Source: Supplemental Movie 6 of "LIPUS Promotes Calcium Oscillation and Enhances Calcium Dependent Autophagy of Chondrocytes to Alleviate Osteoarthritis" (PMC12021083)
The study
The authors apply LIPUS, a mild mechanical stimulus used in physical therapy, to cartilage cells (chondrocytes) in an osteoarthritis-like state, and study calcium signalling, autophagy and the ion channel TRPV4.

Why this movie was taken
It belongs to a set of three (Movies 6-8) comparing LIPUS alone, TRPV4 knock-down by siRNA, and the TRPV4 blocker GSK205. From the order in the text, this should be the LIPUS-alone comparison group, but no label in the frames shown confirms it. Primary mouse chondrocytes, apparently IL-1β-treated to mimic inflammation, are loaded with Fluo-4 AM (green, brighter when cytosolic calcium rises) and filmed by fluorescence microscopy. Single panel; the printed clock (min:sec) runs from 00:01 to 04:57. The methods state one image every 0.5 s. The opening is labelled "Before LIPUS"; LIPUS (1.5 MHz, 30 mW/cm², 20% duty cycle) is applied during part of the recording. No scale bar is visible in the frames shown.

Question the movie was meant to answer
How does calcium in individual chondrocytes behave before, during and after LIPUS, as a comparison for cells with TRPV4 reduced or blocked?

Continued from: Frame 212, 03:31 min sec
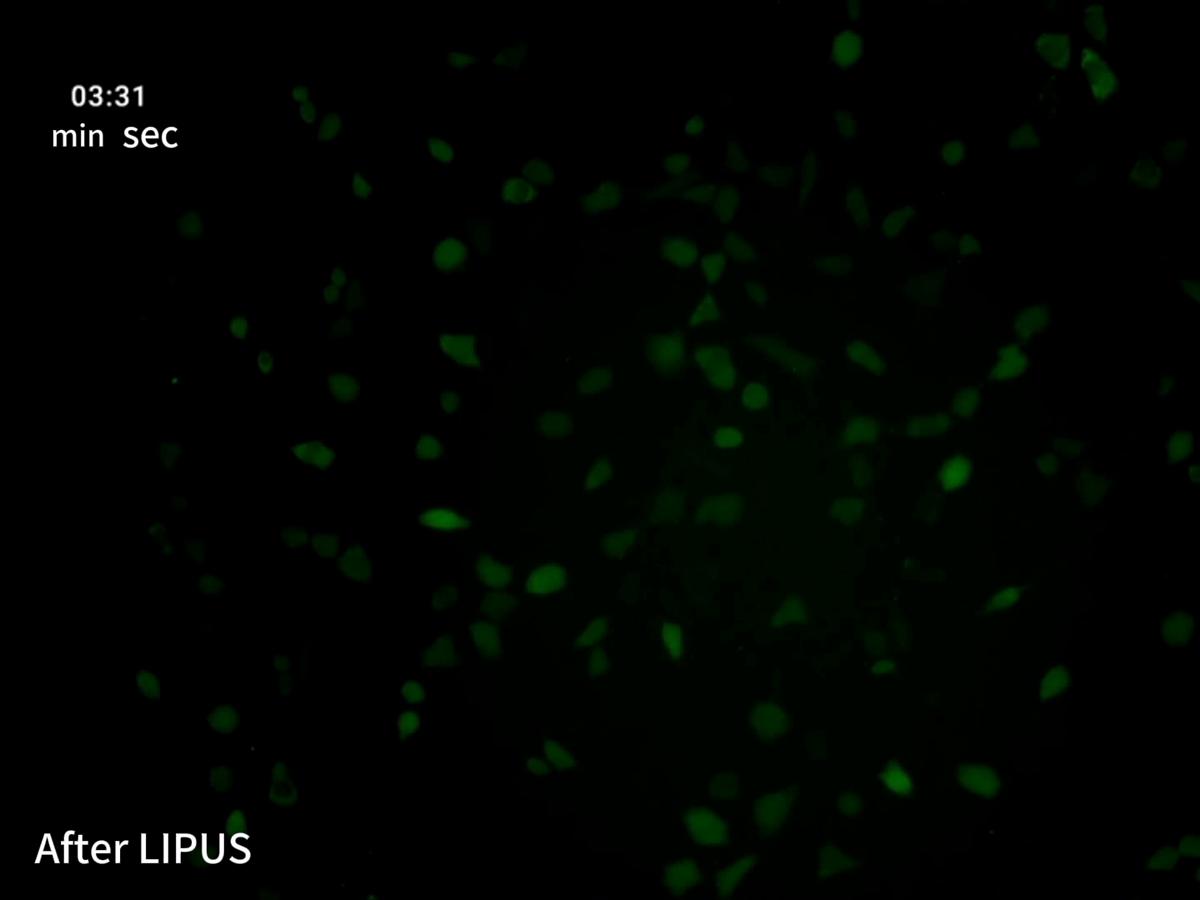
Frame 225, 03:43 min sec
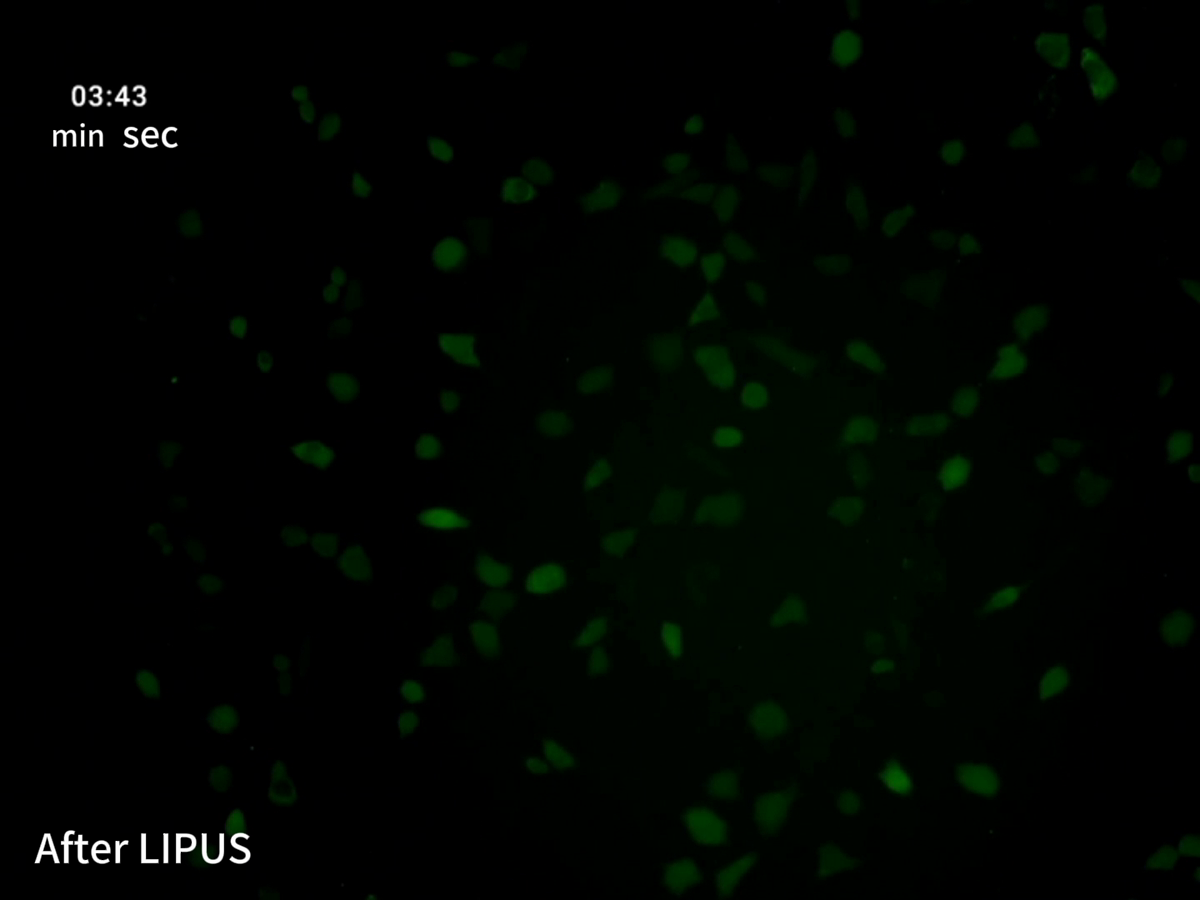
The chondrocytes are mainly recovering now, as the rises seen at 03:31 end cell by cell while most of the population holds steady. The lower of the paired small cells is back at rest by about 03:33, within some 5 s of its peak. The broad, dim cell below the cluster stays up until about 03:36 and then drops to near its resting level by 03:43. Both rises were therefore brief transients that ended faster than they began. For the broad cell this is a second full pulse, almost 90 s after its first, so repeated firing is not unique to the cluster cell.

Meanwhile, a dim rounded cell near the lower edge climbs from about 03:36 and is still rising at 03:43, more than half again above its earlier level, yet the larger cells beside it barely change. Again the signal stays within one cell, so a spreading wave is not evident. More than two minutes after LIPUS, firing is confined to a few cells and unsynchronised, with no clear sign of TRPV4's role.

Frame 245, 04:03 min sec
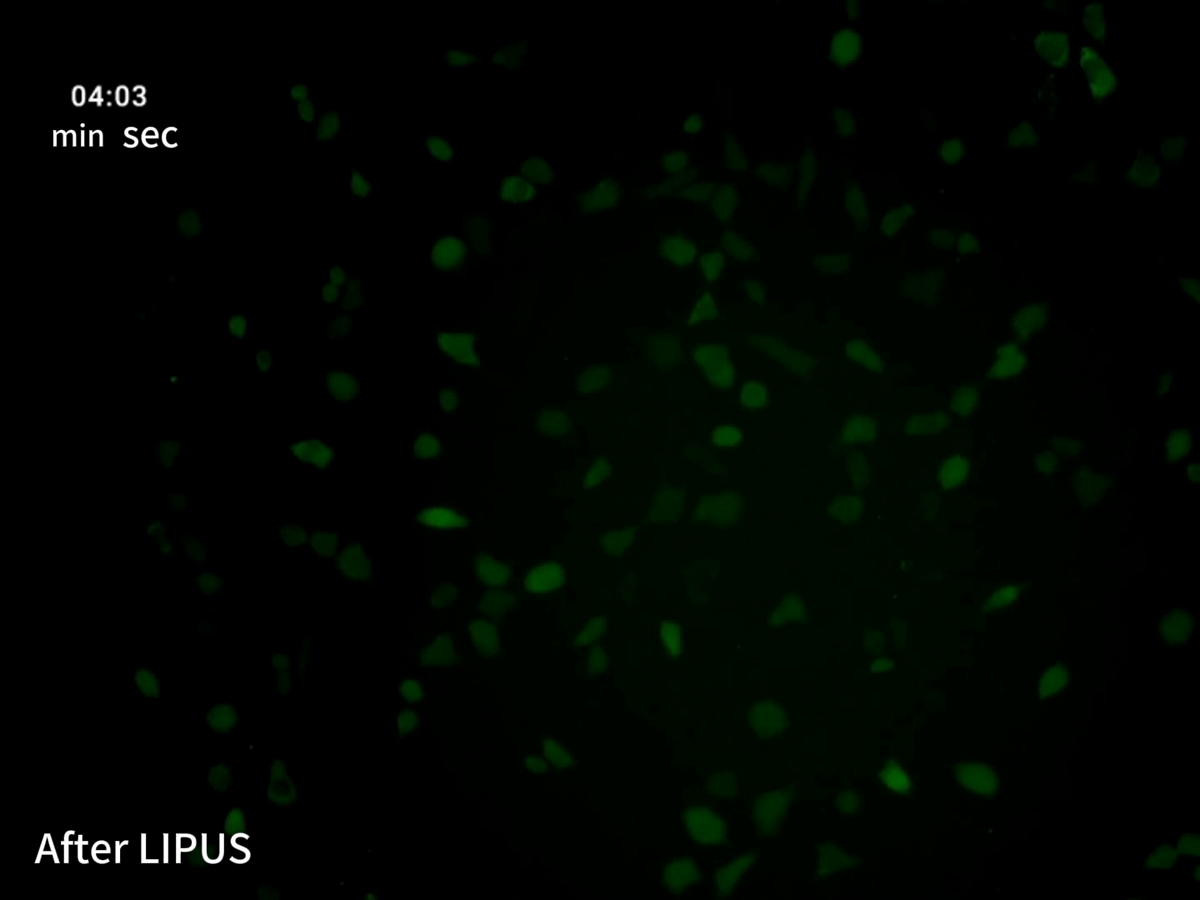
Most chondrocytes keep their calcium steady about two and a half minutes after LIPUS ended, but the cluster cell above the centre fires a fifth time. It climbs from about 03:45, roughly doubles by 03:57 and is dim again by 04:00, with its touching neighbours flat. The pulse follows the fourth by about 33 s, nearly the same spacing as before it, so the cell now looks like a regular short-period oscillator. Each pulse is also a little lower than the one before, which could mean that less calcium is released each time. The shape is unchanged, a climb of about 10 s and a collapse of a few.

The rounded cell near the lower edge peaks near 03:45 and has mostly fallen by about 03:51, while the larger cells beside it barely change. Its rise was another brief, self-limited pulse of about 10 s. The broad cell below the cluster stays quiet after its second pulse, again not following the cluster cell.

The steady majority argues against a sustained, population-wide calcium elevation left behind by LIPUS.

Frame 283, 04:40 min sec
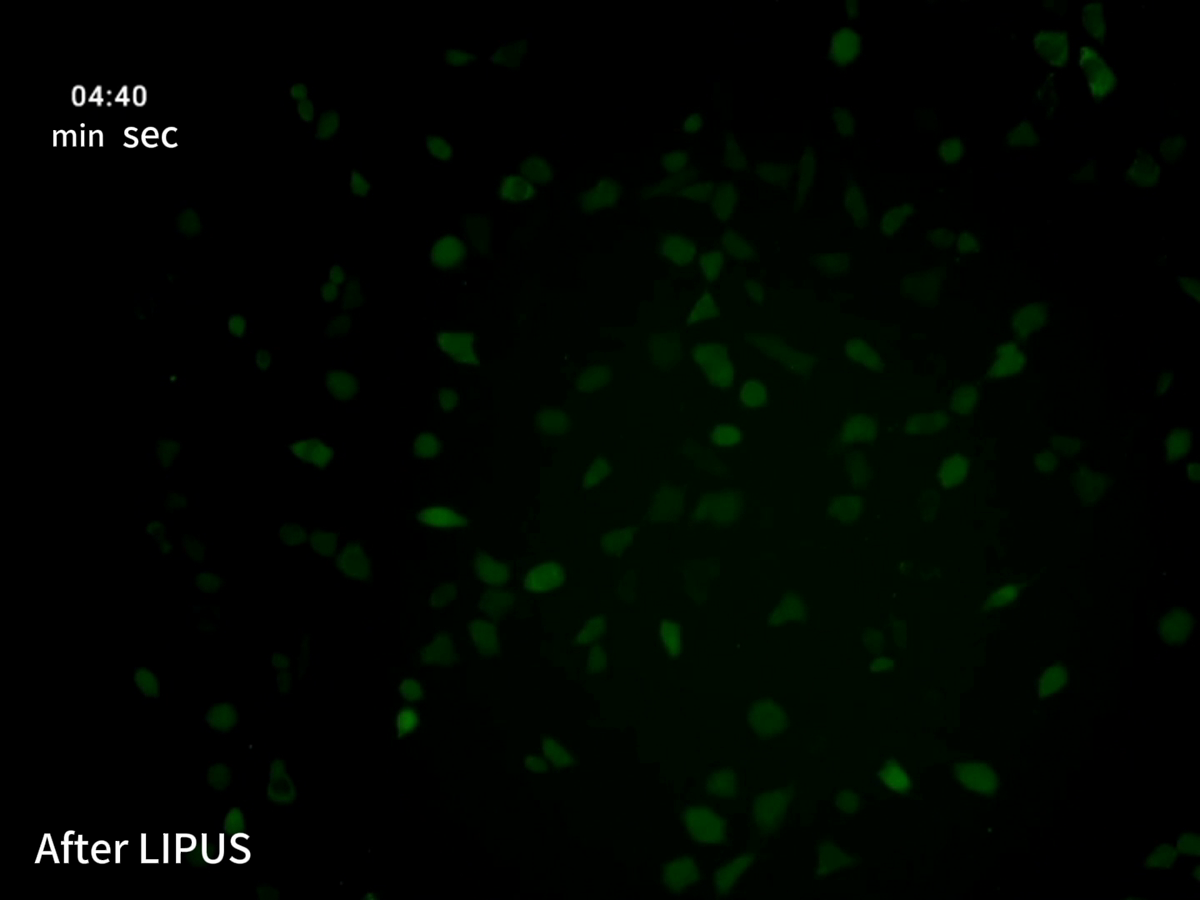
One chondrocyte makes a slow, large calcium rise about three minutes after LIPUS ended, while nearly all the others hold within 10%. It is the lower of two small rounded cells paired toward the lower left: it creeps up from about 04:20, is clearly brighter by 04:30 and has more than doubled at 04:40, still climbing. Its close partner barely changes, so this is again a signal contained within one cell, probably ER release or channel entry outpacing the pumps. A local rise beside a steady neighbour also argues against a focus or illumination change. This cell has fired before, so it too is a repeat responder.

The rounded cell near the lower edge gives a small pulse around 04:13 and is rising again at 04:40, so it is also firing repeatedly, about every 30 s. The cluster cell above the centre has now been silent for over 40 s since its fifth pulse, longer than its last two intervals of about 33 s, so its faster rhythm has at least paused. Firing this late needs no ongoing ultrasound and cannot be assigned to TRPV4.

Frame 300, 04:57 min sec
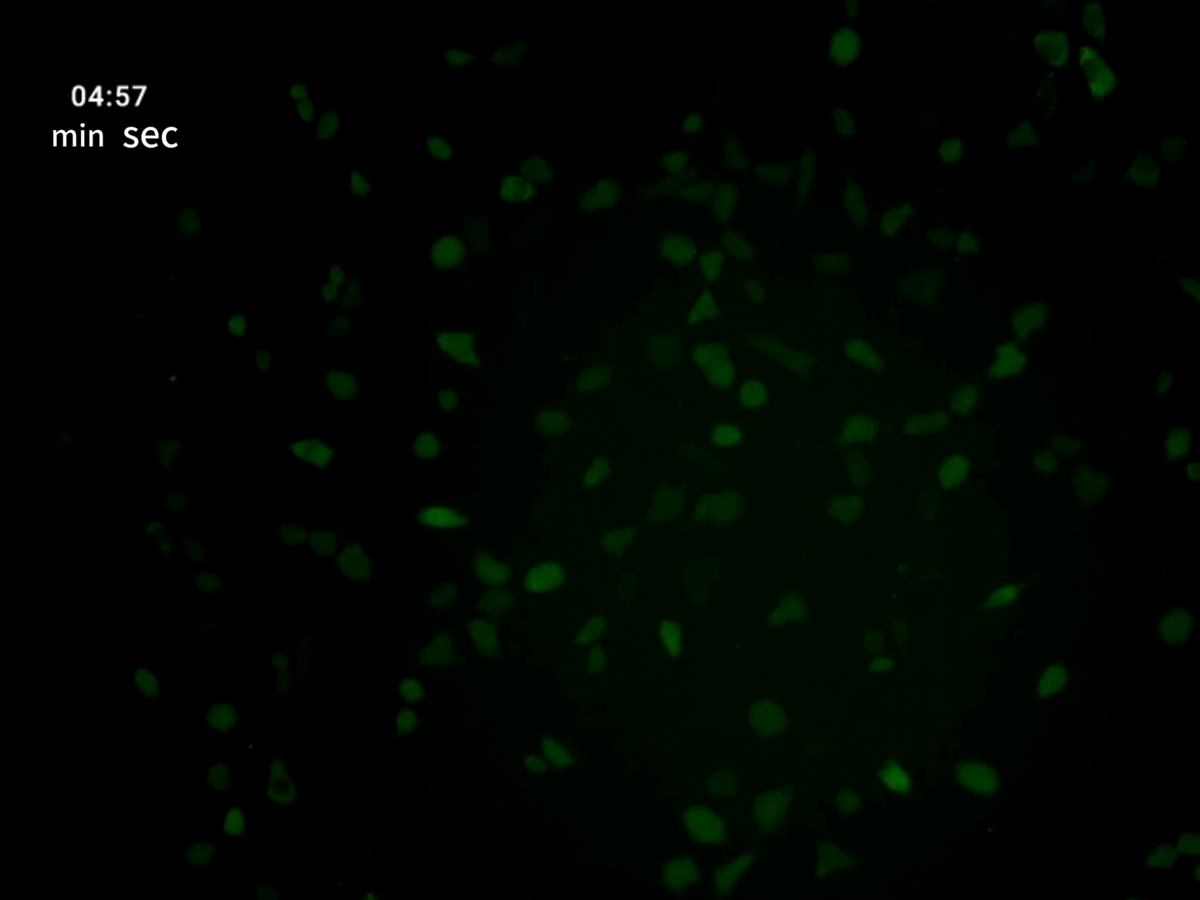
The paired chondrocyte toward the lower left completes its calcium pulse. It peaks near 04:44 at about three times its resting level, is still high at 04:46 and is near rest by 04:51-04:53, while its close partner hardly changes. The climb took over 20 s and the fall only about 6 s. A drop this abrupt and confined to one cell is not dye leak or bleaching. Release or entry may have shut off with pumping taking over, but pumps usually leave a slower tail than the rise. The rounded cell near the lower edge peaks near 04:42, its strongest pulse so far, and is down by about 04:47.

The cluster cell above the centre stays silent to the end, about a minute after its fifth pulse. Its spacing had shortened from 68 to 33 s before it stopped, so it behaves as an oscillator that can switch on and off rather than a steady clock.

The recording ends with cell-autonomous pulses before, during and after LIPUS, and no visible collective response. Peaks were commonest during LIPUS and became rarer afterwards, but the short, already active baseline prevents crediting that to the sound, and any TRPV4 role needs the knock-down and GSK205 movies.

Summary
Chondrocytes keep cytosolic calcium low by pumping. Channel entry or ER release can briefly overcome this, and Fluo-4 then brightens. Here most cells changed little from one minute to the next, while 31 of about 111 outlined cells produced some 44 clear peaks in five minutes, out of step. In human cartilage slices, 13-47% of chondrocytes fired spontaneously over 15 minutes, depending on zone (PMC5719003).

Before LIPUS, about ten cells were already climbing, an edge cell peaked near 00:22 and a bright spindle cell was fading. LIPUS ran from 00:29 to 01:30. During it, many cells crested one after another, including climbs begun before the sound, and a nearly invisible spindle cell flashed at 00:59. Afterwards the brightest cells settled one by one to lower plateaus.

One cell in the cluster above the centre fired at 00:51, 01:59, 02:49, 03:23 and 03:57, then fell silent. A broad cell below it fired near 02:08 and 03:34, the lower of a lower-left pair near 01:30, 03:28 and 04:44, and a lower-edge cell several times from 02:23. Adjacent cells barely changed. No collective rise or spreading wave appeared. A mild late brightening of the dimmest cells went with the background haze, so it is probably optical.

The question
The movie answers partly. LIPUS onset and offset brought no synchronous response. Peaks numbered about 3-6 in the 28 s before LIPUS, 19 in the 61 s with it, 9 and 7 in the next two minutes and 6 in the last 90 s. Activity was thus highest during LIPUS and declined afterwards, but the excess over the short baseline is not secure, because several of those climbs began before onset.

The companion movies with the same timing labels, inferred to be the TRPV4 knock-down and GSK205 groups, were far quieter: about 7 peaks in 80 cells (Movie 7) and 4-9 in about 100 (Movie 8). That fits TRPV4 supporting this activity, but they are single fields, were already quiet before LIPUS, and the groups are not labelled. Movie 6 as LIPUS alone is also inferred.

A caution concerns time order. The pulses here climb over about 10 s and collapse in about 4 s (25 of 27 fell faster than they rose; none did the opposite), whereas most in Movies 1 and 2 rise fast and decline slowly. The background haze also grows late here but fades in Movies 7 and 8. The images may therefore run backwards under the printed clock. If so, the before, during and after assignments, and the account of recovery by pumps, would not hold.

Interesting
1. The reversed pulse shape is the strongest oddity. Either these cells build calcium slowly and shut it off abruptly, or the frame order is inverted. I favour inversion, with moderate confidence. The original time-stamped image stack would settle it.

2. A few cells fire repeatedly while their neighbours stay silent, and the cluster cell's spacing shortens from 68 to 33 s. This could mark an excitable subset with more IP3 receptors or stronger ER refilling. I am sure of the repeats, not of the cause, and the shortening depends on the frame order. Longer sham recordings, with ER depletion by thapsigargin or calcium-free medium, would test it.

3. The brightest fifth of cells ended at about 62% of their starting signal, while the rest hardly changed. In Movies 7 and 8 the brightest cells kept about 85%, and each fall here has its own time, so bleaching alone is unlikely. By the clock, elevated calcium is settling; with reversed frames, cells would instead be turning on. Ratiometric Fura-2 and a longer pre-imaging rest would help.

4. A few cells toward the upper right look patchier from 02:33 on than at 00:01. Fluo-4 may be entering organelles, or bright cytosol may have masked the texture earlier. Confidence is low, since a focus shift could look similar. Organelle dyes, z-stacks and a cytosolic GCaMP would help.

